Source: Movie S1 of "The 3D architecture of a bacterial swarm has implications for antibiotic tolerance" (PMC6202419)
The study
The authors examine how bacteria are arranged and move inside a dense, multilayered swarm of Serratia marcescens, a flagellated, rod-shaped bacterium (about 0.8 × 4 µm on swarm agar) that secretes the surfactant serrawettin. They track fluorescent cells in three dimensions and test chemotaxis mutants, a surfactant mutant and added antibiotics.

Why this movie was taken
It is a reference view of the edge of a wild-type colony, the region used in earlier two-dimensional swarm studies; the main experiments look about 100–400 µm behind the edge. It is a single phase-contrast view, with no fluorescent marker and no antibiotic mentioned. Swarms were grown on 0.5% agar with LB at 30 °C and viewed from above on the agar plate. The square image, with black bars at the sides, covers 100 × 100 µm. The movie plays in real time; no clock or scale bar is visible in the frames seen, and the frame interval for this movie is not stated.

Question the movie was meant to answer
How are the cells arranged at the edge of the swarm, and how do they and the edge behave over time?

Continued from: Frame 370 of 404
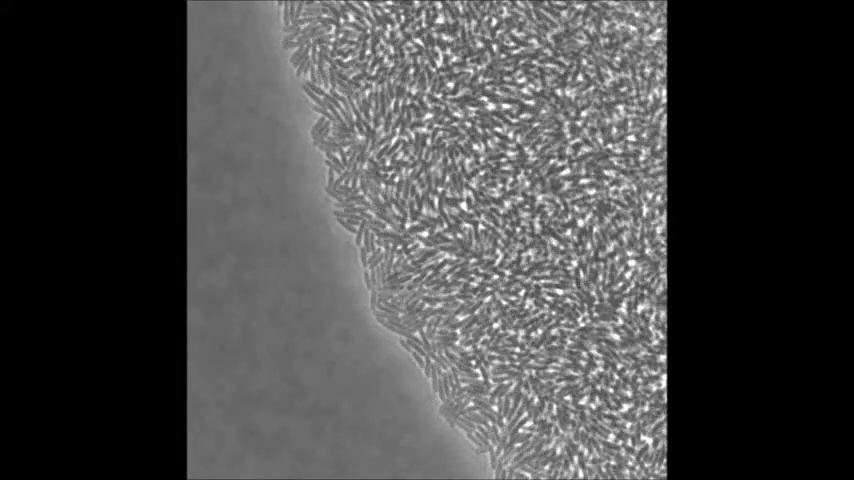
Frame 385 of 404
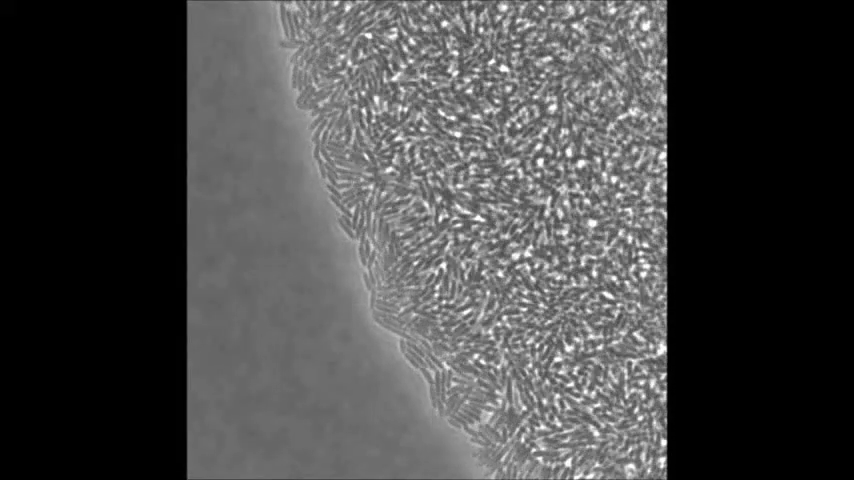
The swarm advances mainly by filling recesses, and the stretches that were already ahead hardly move. Near one end of the border, the recess gains about 2 µm. Its edge-parallel rods give way by about mid-interval to a tilted packet with a few crosswise rods, so new or reoriented cells occupy the ground as it opens. At the opposite end, pale rods splay into another recess late on, with a similar gain. They probably form a thin layer carried or pushed outward with the liquid.

Between the first recess and the midway bulge, stepped packets become a smoother lining of rods nearly end to end, with a splayed group just behind. This again suggests that the meniscus turns arriving cells sideways as surface tension evens the outline.

The bulge's packet survives throughout and its tip stays fixed within about 1 µm. The many deeper rods that had pointed toward the border have dispersed into short-lived patches without a broad surge, so orientation alone still does not predict advance.

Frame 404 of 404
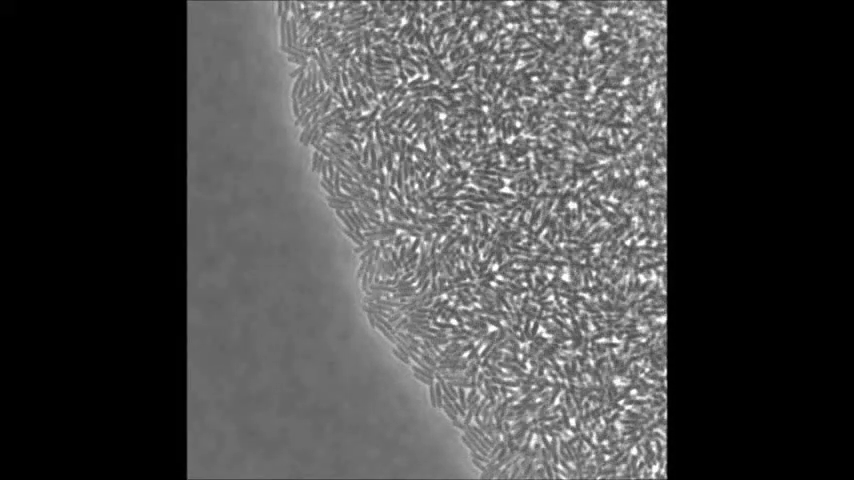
The swarm ends with its front still creeping outward in local slips, and the midway bulge, recently held at its tip, moves again. The recess on one flank fills early with rods nearly end to end, gaining about 2 µm. The tip follows late, by roughly 1–1.5 µm, after outward-facing rods splay there; they have partly reoriented by the end. Those rods may have pushed the meniscus, or liquid arriving from the flanks may have released it.

Farther along one side, tilted packets occupy another recess, also gaining about 2 µm. On the other, a small outward-facing pair stays nearly in place, as does an edge-parallel packet near the end of the border.

Swimmers meanwhile keep rebuilding curved rafts without a common outward stream. Overall, the rim behaves as slowly exchanging, confined packets in front of a rapidly mixing interior. Swimming probably supplies cells and pressure, while the liquid edge sets where and when they advance; this view alone cannot separate the two.

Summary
The *Serratia* swarm is a crowd of rods, probably driven by flagella, confined in a thin liquid film. Its interior mixes quickly while its rim exchanges cells slowly. Motion rises steadily inward: rods about 3 µm behind the border move typically about 0.1 µm per frame, those about 10 µm in nearly 0.3 µm, and those 15–20 µm in at least 0.4 µm. Interior rafts lose their pattern within about five frames, whereas some rim packets last many (for example around 143–187, 271–297 and 308–328).

Between frames 1 and 404 the border advanced about 15 µm on average, nearly four cell lengths: roughly 14–18 µm along most of it and 10–13 µm toward one end. Rods always filled the colony up to its edge. The average pace was nearly constant, about 0.37 µm per ten frames, and the front never stalled as a whole. Beneath this the advance was local: a lagging stretch caught up by 143, one half lagged by 271, two bulges grew by 346, and the recess between them caught up by 370. Behind the border, fast motion nearly cancels, leaving a slow net outward drift similar to the front's own pace.

Surface tension, pinning on the agar and serrawettin probably govern where the edge slips, while swimming supplies cells and perhaps pressure. No clock is shown, and about every ninth step is a double one, as if a frame had been dropped, so times are frame numbers and I give no speed per second.

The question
The movie answers this partly. It clearly shows resolvable rods at the rim in small side-by-side packets, some along the border and others tilted or pointing outward (frames 1, 171, 286, 404). Farther in, crossing rods suggest stacking, with alignment only in short-lived patches; the movie's legend gives one or two layers here.

It also clearly shows rim packets changing more slowly than the interior, and a border that advances unevenly in place but steadily on average, without cells escaping onto bare agar (52–171, 330–404).

It does not itself count layers, follow single swimmers through the interior, or show whether cell pushing or liquid inflow moves the edge. Nor does it show where the liquid ends: in *E. coli*, liquid can extend about 30 µm ahead of the cells (PMC4616241), so the cell border need not be the film's outer edge.

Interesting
1. The edge advances by local slips, yet its average pace hardly changes. Over the next twenty frames, the most recessed parts of the border gain about 1 µm and the most protruding about 0.6 µm. This could mean temporary pinning followed by levelling through surface tension. I am fairly sure of the pattern, though the tendency is modest, and less sure of the cause. Test: image the liquid edge interferometrically in wild type and a serrawettin mutant, on agar of differing wetness.

2. A curved raft formed behind an edge-parallel lining by frame 330, and a bulge of about 3 µm followed there by 346. Collective thrust might build pressure before the meniscus yields. Confidence is low: this is one case, other rafts facing the border (316, 370) brought no matching surge, and over the whole movie outward-facing rods, at the rim or just behind it, do not predict where the border gains next. Test: measure many raft–advance pairs with tracer beads, and stop flagellar motors acutely.

3. Rods repeatedly line up along smooth borders, then tilt again (271–308, 330, 385). Rim rods lie along the border more often than across it. The meniscus may turn arriving cells sideways while incoming swimmers disturb them. The pattern is clear; the cause is only probable. Test: track sparsely labelled cells at the rim, comparing smooth and notched edges and motile and motor-disabled cells.

